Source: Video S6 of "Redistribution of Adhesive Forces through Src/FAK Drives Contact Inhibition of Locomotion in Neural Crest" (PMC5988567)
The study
The authors use cranial neural crest cells dissected from Xenopus laevis embryos (stage 18) and cultured on fibronectin to ask how adhesion to the matrix, adhesion between cells, and the kinases Src and FAK relate to what cells do when they collide.

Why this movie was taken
To look at single cells under the inhibitors used in the collision experiments. Three brightfield panels, left to right: control; PF-573228 (FAK kinase inhibitor; 2 µM is given for in vitro assays); SU6656 (Src inhibitor; 5 µM is given for in vitro assays). There is no fluorescent marker. Coloured lines laid over the cells are tracks of their positions, not a signal from the cells; the caption gives blue and red, but a green one is also seen in the SU6656 panel. 20x objective, one frame every 3 min; the printed clock starts at 00:00 and appears to be hours:minutes. No scale bar is visible, and some frames of the file are repeats.

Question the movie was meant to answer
How do single cells behave over time in each of the three conditions, including any change in position or shape?

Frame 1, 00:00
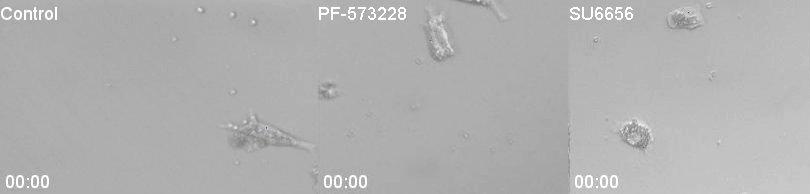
These are cranial neural crest cells from the frog embryo, migratory cells that crawl on fibronectin. Integrins grip the matrix and recruit FAK, which brings in Src to phosphorylate partners such as p130Cas. In mouse fibroblasts this speeds adhesion turnover and actin assembly at the front (PMC2956669), and phosphorylated p130Cas can switch on Rac (PMC2553404), while myosin contraction pulls in the rear. Blocking either kinase could therefore slow a cell, stop it spreading, or leave it moving almost normally if enough adhesion turnover remains. Filming single cells tests that baseline, so that an altered collision response is not mistaken for a simple failure to crawl.

At the start, the control cell is attached and polarised, with a wider end bearing short projections and a long taper opposite; the wider end is probably the front, but only movement can show this. A dark, blurred patch overlaps that end and may be a separate object. Under FAK inhibition, the main cell is also elongated with a blunt, wide end, so polarised shape does not demand full FAK activity, at least at this dose and exposure. Both Src-inhibited cells are more compact, one nearly round, which could mean weaker spreading or just ordinary variation between cells. Their granular interiors are probably yolk platelets. No track has been drawn yet, so motility is still unknown.

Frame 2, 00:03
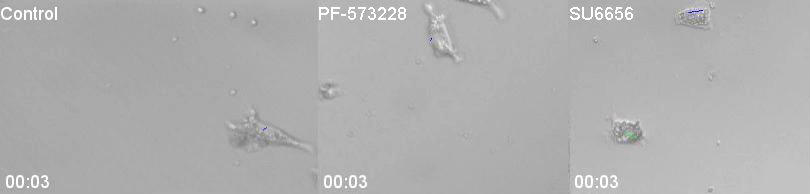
Src-inhibited cells can still remodel their edges and shift position within three minutes, so their compact shape at the start did not mean they were immobile. The upper cell changes from rounded to angular and flat-edged as its body shifts one way. The lower cell shifts the opposite way and puts out small pointed projections. Opposite movements past stationary debris rule out stage drift. Enough actin assembly and adhesion turnover probably remains, either because Src is only partly blocked or because other routes to Rac compensate.

The FAK-inhibited cell changes shape more than position: its wide, blunt end narrows to a point and its opposite end now carries prongs. This suggests that a broad protrusion has retracted under myosin tension while parts of the edge stayed anchored. The control cell reshapes the short projections on its wider end but keeps its taper and barely advances, so its front is still unconfirmed. One interval is too short to rank speeds between conditions.

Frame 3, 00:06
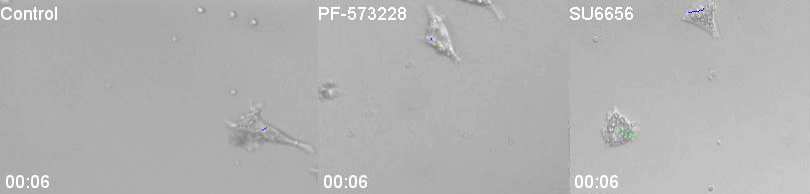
The lower Src-inhibited cell keeps moving the same way for a second interval, now with a clearer change of shape. Its squat, oval body becomes roughly triangular, drawn to a point on one side, and its granular interior shifts along with the outline, so the cell body is being carried and not just its edge. This probably reflects new protrusion and adhesion on the advancing side while actomyosin pulls in the opposite margin. The upper Src-inhibited cell pushes a single tapered process out from one corner of its flat lower edge, well beyond where that edge lay, so actin-driven protrusion is making a candidate front there. Src inhibition at this dose therefore does not lock these cells into a compact form.

The FAK-inhibited cell loses its pronged end, which resolves into one narrow taper, but its body stays nearly in place, so it can remodel adhesions without making much headway. The control cell keeps its long taper and hardly moves; six minutes still cannot separate slow motility from a pause.

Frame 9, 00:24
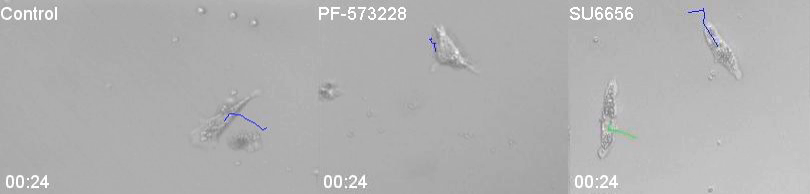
The control cell lets go of its rear and then turns. Its long taper holds through 00:09 and is gone by 00:12, too fast for gradual shortening, so the tail adhesions probably failed under myosin tension. The body moves away from the former tail, then elongates along a new axis, and by 00:21 a thin lamella fans out at one end with a narrow process trailing at the other. This confirms the taper was a rear. The dark, blurred patch stays behind as the cell leaves, so it is a separate object.

The upper Src-inhibited cell broadens its new process into a wide leading end, advances steadily behind it, then narrows to a spindle. The lower one stalls after about 00:09 and stretches perpendicular to its earlier path, perhaps because two opposed ends pull about equally. The FAK-inhibited cell keeps reshaping but gains little ground, consistent with poor adhesion turnover, though one tracked cell cannot establish that.

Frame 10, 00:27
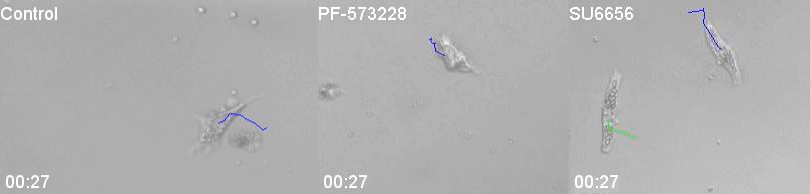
The upper Src-inhibited cell is advancing by pushing its front ahead of its body. Its leading tip lengthens into a clear, granule-free process while the granular interior follows only a little and the rear stays almost in place, so the cell stretches. This fits actin-driven protrusion running ahead of rear release. One side of the new process curves inward, probably because contractile actin pulls the edge taut between adhesions. The lower Src-inhibited cell extends one end of its spindle while the opposite end draws in slightly, a first hint that its tug-of-war is resolving.

The FAK-inhibited cell shortens: its blunt end and a side projection pull in while the tapered tip stays put. Its centre therefore shifts mainly by retraction, so at least some adhesions can still release. The control cell continues toward its lamella, whose margin becomes ragged, while the narrow process still trails, supporting the front and rear assigned after its turn.

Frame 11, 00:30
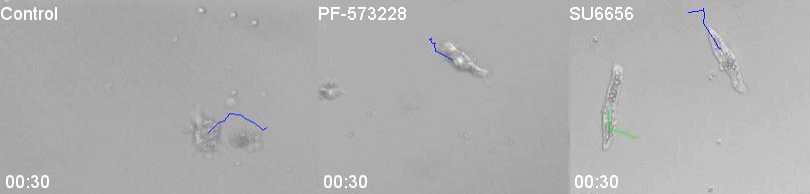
The control cell releases its rear a second time. Its long trailing process is gone within three minutes and the body shifts toward the former lamella, leaving a compact cell with a ragged margin. The speed again suggests that myosin tension overcame the tail's hold. A small body remains exactly where the tail tip had been, so the tip probably tore free of the cell and stayed stuck to the matrix. Stretching and abrupt release now look like a repeated cycle in this cell.

The FAK-inhibited cell now gains ground: its tapered tip extends, and the opposite end follows by about half as much, so the whole body moves and lengthens slightly. The tapered end is probably now the front, which weakens the idea that this cell only reshapes on the spot.

The upper Src-inhibited cell widens its leading process into a rounded tip, and granules begin moving into it, so the body is starting to follow. The lower cell extends the same end as before, now blunt, while the other draws in a little and its track turns that way, supporting a resolving tug-of-war. Both Src-inhibited cells remain stretched, perhaps because their rears release slowly.

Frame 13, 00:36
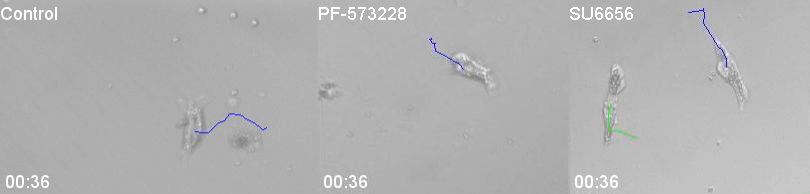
The control cell keeps moving the same way, but now broadside. Its compact body becomes triangular by 00:33, with a straight, taut rear edge, then a narrow spindle lying across its path. Small projections persist on the advancing side, so protrusion there probably continues while actomyosin draws in the rear edge, although a lamella too thin to resolve could be doing much of the pulling.

The FAK-inhibited cell advances a second time toward its new front. By 00:33 the rear has pulled in, leaving a ragged margin that then rounds up, while the front narrows into a short process. This supports the front assigned at 00:30 and shows that the rear can still release.

The lower Src-inhibited cell gathers its granules into one end behind a narrowed waist, and that end spreads a clear flank. The tip barely advances, but the opposite end shortens, so the tug-of-war continues to resolve. The upper cell extends a tapered tip, bulges at one side and only now draws up its tail.

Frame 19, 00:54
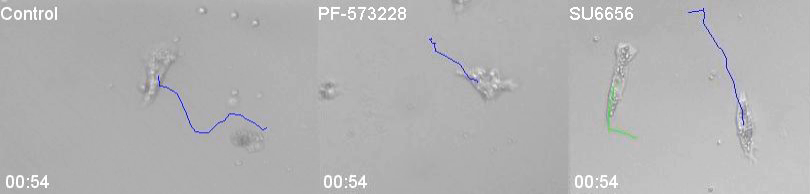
The control cell goes through a third stretch-and-release cycle and turns again. By 00:39 one pole of its spindle fans into fine projections while the other stretches into a tail; the tail is gone by 00:42 and the body has shifted toward the fan. Its broadside advance was therefore brief. A new side projection at 00:45 loses out, and by 00:54 the cell is elongated again with one broad end, probably because competing protrusions keep resetting its front.

The FAK-inhibited cell holds its heading but covers much less ground. Its front branches into slender prongs that lengthen, shift and partly withdraw, perhaps because new protrusions are poorly stabilised.

The upper Src-inhibited cell travels almost straight, over a distance similar to the control's. Its rear draws up by 00:45, then it stretches again, so release is not blocked. The lower cell is settling its tug-of-war in favour of one end: its waist fills out, the granule-rich end broadens into a front, and the opposite end follows slowly as a taper.

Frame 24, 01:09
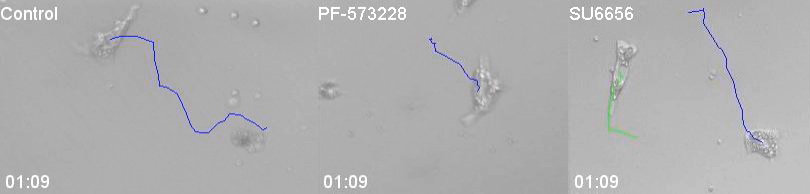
The control cell keeps crawling by cycles of stretching and release, turning sharply on the way. Its lower taper pulls in by 00:57 and the body advances. A new taper pointing sideways at 01:00 is gone by 01:03, and by 01:09 a broad granular front leads at a near right angle to the last path, trailing a long tail. The cell probably chose this front from its own competing protrusions, as no neighbour is visible to redirect it.

The FAK-inhibited cell loses its front: two new arms grow across its path, making it three-cornered by 01:03 to 01:06. The old leading point then withdraws, leaving a spindle pulled both ways and hardly moving. Protrusion is therefore active, but perhaps poorly coordinated.

The upper Src-inhibited cell draws in its tail and spreads abruptly at 01:00, with a clear rim. It ends broad and squarish as its straight run slows and bends. The lower cell's tail thins and shortens while its front barely advances, so its slow gain now comes mainly from drawing in the rear.

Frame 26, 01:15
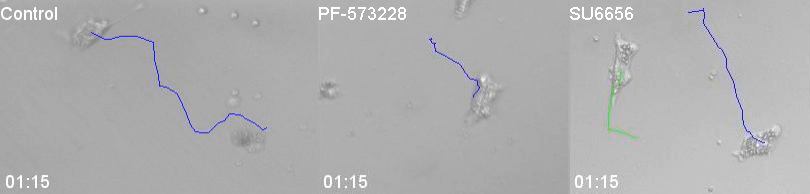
The control cell completes another stretch-and-release cycle, but this time the tail tip keeps its grip. By 01:12 the cell's contents have drained out of the tail, leaving a compact body, while a small body stays where the tip had been. At 01:15 a thin thread still ties it to the cell, probably a retraction fibre. In rat kidney cells, integrin-rich swellings on such fibres tether them to the matrix, and the pairing of integrin α5β1 with fibronectin promotes their formation (PMC5674152). The cell moves on past its former front, with a faint, thin margin ahead. The heading survives, so withdrawing the tail need not reset the front.

The FAK-inhibited cell breaks its two-way pull. Its upper arm withdraws, while the lower arm's tip stays almost fixed, so the body shifts toward that arm mainly by retraction. Contraction and local adhesion release are therefore still working; what it lacks is much new advance.

The Src-inhibited cell that ran straight (the upper one at the start) now stalls. It spreads to a broad square with clear corners at 01:12, then narrows into a spindle across its old path, with a rounded lobe at one end and small prongs at the other. Opposed protrusions probably now compete. The other Src-inhibited cell bulges at its waist and extends a small projection at its front, with little net travel.

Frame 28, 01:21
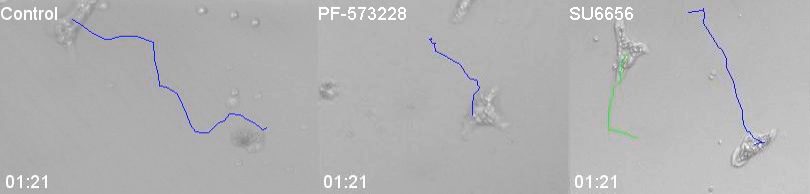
The right-hand Src-inhibited cell, which had stalled, is settling its competing ends. Its pronged end fills out by 01:18 and spreads into a smooth, clear-rimmed lobe by 01:21, while the formerly rounded end narrows to a taper. The track hardly advances, so the cell has probably rebuilt a front, perhaps by concentrating Rac-driven actin there, before moving its body. The other Src-inhibited cell gains ground: its tail shortens sharply by 01:18 as a slender process extends ahead. A side arm then fills with granules, so a second possible front is forming.

The control cell keeps moving with a slight bend, elongating across its path until one end reaches the edge of view. Broadside crawling may thus recur, perhaps with a lamella too thin to see along its leading flank. The small body left at its old tail tip holds its place until 01:18 and lies beside the cell by 01:21, so that last anchor has probably failed and the thread has pulled it in.

The FAK-inhibited cell moves on toward its lower arm, whose end widens between two prongs until the cell is three-cornered again. This adds new protrusion to the earlier retraction-led shift, but the spread corners may be anchoring it in several directions.

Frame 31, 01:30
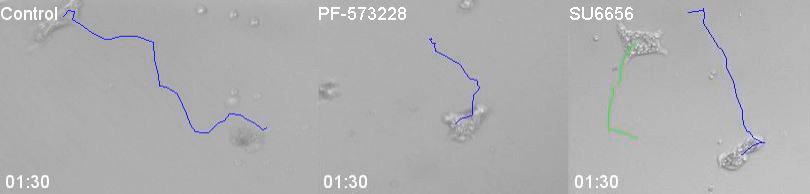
The FAK-inhibited cell frees itself from its three-cornered hold. Its right-hand corner is gone by 01:27, leaving a narrow spindle whose body has moved toward the left-hand prong; by 01:30 it spreads again into a crescent, with a concave edge between two arms and a broad, lobed margin opposite. The corners therefore anchored it only briefly, and some adhesion release clearly persists under the inhibitor.

The right-hand Src-inhibited cell follows its rebuilt front, doubling back sharply from its old heading. Its thin rear taper pulls in by 01:24 as the clear-rimmed lobe advances. The lobe then runs ahead of a narrow neck while the rear holds, and travel nearly stops by 01:30. The other Src-inhibited cell extends its side arm, withdraws its lower tail and ends broad and cornered, its track bending toward that arm, so the second front is gaining.

The control cell stretches one end away from its body, but it is partly out of view, so its hooked track is not secure evidence of a turn.

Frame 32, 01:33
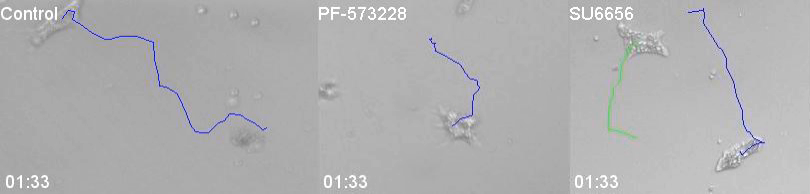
The FAK-inhibited cell swaps its crescent for a star, pushing out several short, pointed processes around a compact granular body, which still takes a step of about its usual length in the same direction. The lobed margin did not become a lasting front. Actin protrusion is plainly active under the inhibitor, but its sites are scattered, and the points have not yet stopped the body; one cell cannot show whether lost FAK activity is the cause.

The right-hand Src-inhibited cell fills in the narrow neck behind its lobe, as the lobe itself tapers to a point and the rear stays put. The cell becomes more spindle-like, so its contents have probably redistributed along it before the rear lets go. The other Src-inhibited cell draws its side arm into a sharper point and loses some of its squareness, with little travel, so that arm remains a candidate front.

The visible end of the control cell rounds up and moves slightly outward, suggesting that the cell body is following its extended process.

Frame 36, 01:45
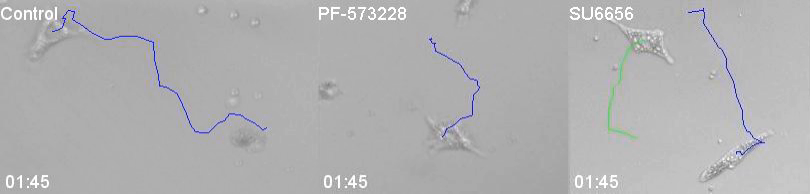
The right-hand Src-inhibited cell stretches because protrusion outpaces rear release. Its front extends until about 01:42 and then stops, while a clear bulge on one flank appears at 01:39 and flattens away, so that side protrusion probably failed to stabilise. By 01:45 a thin process extends from the former rear, so the cell is pulled both ways and its track hardly moves. The other Src-inhibited cell withdraws the spike at one upper corner after 01:39 and stretches between two long, opposed processes while its body stays put, so neither has yet won as a front.

The FAK-inhibited cell briefly gathers its star into a spindle by 01:36, with one long arm. A second arm grows opposite by 01:42, and it is many-pointed again by 01:45. Its body edges away from the long arm, but slowly, consistent with competing anchors.

The control cell comes back into view as a triangle, its body moving inward with a taper trailing. The hooked track at 01:30 therefore did mark a real turn.

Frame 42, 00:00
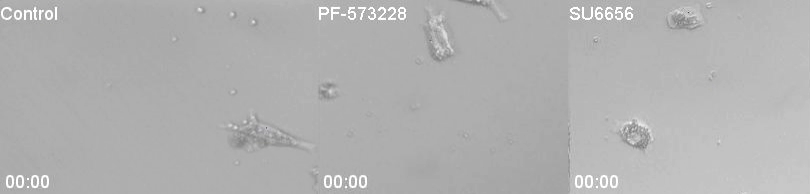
The cells end the recording still remodelling; the return to 00:00 is the movie replaying, not cells rounding up or jumping back. Before that, the right-hand Src-inhibited cell breaks its two-way pull. Its former rear process lengthens, rounds at the tip by 01:51 and is still fully out at 01:54. It is gone by 01:57 and the body then follows the opposite end, which has broadened by 02:00. The process lasted several frames because it was growing and holding; once it let go, release took no more than three minutes, as in the control. The other Src-inhibited cell swells its lower process into a lobe by 01:54, then becomes triangular without advancing.

The FAK-inhibited cell stretches between two arms by 01:57, then loses the right one by 02:00 and raises a new projection elsewhere, edging along slowly. The control cell narrows to a taper and makes small back-and-forth shifts near the field edge.

Over two hours the control travels farthest, and all three inhibited cells keep moving. Neither drug abolishes crawling, but so few cells cannot establish a difference in speed.

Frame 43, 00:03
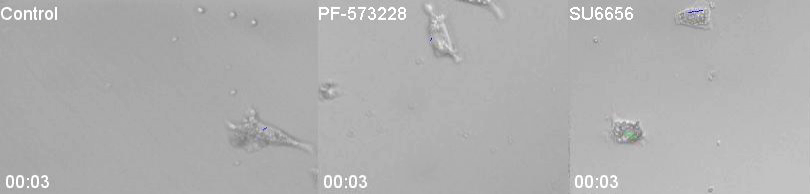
The cells are replaying their first three minutes, so this interval adds no new behaviour and should not be counted as a second observation. What it does allow is a reading in hindsight. Both Src-inhibited cells make the larger first steps, in opposite directions, while the control and FAK-inhibited cells barely shift. Yet the control went on to travel farthest, because it was still stretched over a tail that let go only by 00:12. A single step therefore mostly reports where a cell is in its stretch-and-release cycle, and says little about what the inhibitor does to its speed.

The FAK-inhibited cell already shows what it repeats later: its wide end narrows to a point and its other end splits into prongs, with little travel. Protrusion and retraction are thus active from the start, but probably poorly coordinated into a lasting front. With one cell, that remains a guess.

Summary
Crawling of these neural crest cells fits the usual sequence: the front protrudes and grips fibronectin, then the rear lets go. In other migrating cells, FAK and Src drive adhesion turnover and Rac-dependent actin assembly, while myosin pulls in the rear; none of these molecules is visible here. The control cell repeatedly stretched and pulled in its tail (by 00:12, 00:30, 00:42 and 01:12), twice leaving a small body at the old tail tip, turned several times, and reached the field edge by about 01:21. The FAK-inhibited cell reshaped nearly on the spot until about 00:24, advanced until about 00:42, then slowed as its front branched. Later it alternated between spindle, three-cornered and star shapes. One Src-inhibited cell ran almost straight from about 00:09 to 01:00, spread square by 01:09, and doubled back by 01:24. The other stalled at 00:09 and stretched into a spindle, then advanced slowly toward one end from about 00:27 and was broad and cornered at 01:30. All were still remodelling late in the recording, before the movie replayed from 00:00.

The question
Partly answered. Single cells in all three conditions change shape and position, so neither inhibitor, at the doses used, abolishes protrusion, retraction or crawling. By 01:09 the control has travelled farthest; one Src-inhibited cell has covered about four-fifths of that net distance, while the other and the FAK-inhibited cell cover less than half. By 02:00 the control's net distance is about 1.6 times that of the straighter Src-inhibited cell and about 2.5 times that of the other two, if the panels share one scale. The 00:27, 01:09 and 01:30 frames show this best. The two initially compact Src-inhibited cells at 00:00 are elongated by 00:27, so compactness is not a fixed effect. With one tracked cell in each of two conditions, two in the third, and no readout of kinase activity, the movie cannot establish differences in speed, persistence or shape.

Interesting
1. The FAK-inhibited cell repeatedly makes competing arms (01:03–01:09, 01:21, 01:33, 01:45). FAK may help one front dominate, but the control cell also has competing protrusions. Low confidence. Count protrusions and their lifetimes in many cells, with a Rac biosensor and FAK knockdown plus rescue.

2. The control cell does not always let go of its tail cleanly: a small body marks the tail-tip site at 00:30 and fades by about 00:48, and another, seen from 01:12 and tied to the cell by a thread at 01:15, lies beside it by 01:21. Integrin–fibronectin bonds at the tip may outlast the rest of the tail, as on retraction fibres of rat kidney cells (PMC5674152). The thread is clear; the bonds are a guess. Once it began, a Src-inhibited cell's rear release was just as abrupt (01:54–01:57), so this movie does not show slower release under the drug. Film labelled integrin and membrane every few seconds, with and without each inhibitor.

3. One Src-inhibited cell runs straighter than the control, then reverses with no neighbour in view (01:09–01:30), while its companion stalls early. Persistence may depend on each cell's polarity state more than on Src. The reversal is clear; the cause is a guess. Track many isolated cells while imaging Rac and RhoA activity, and measure residual Src activity in each.

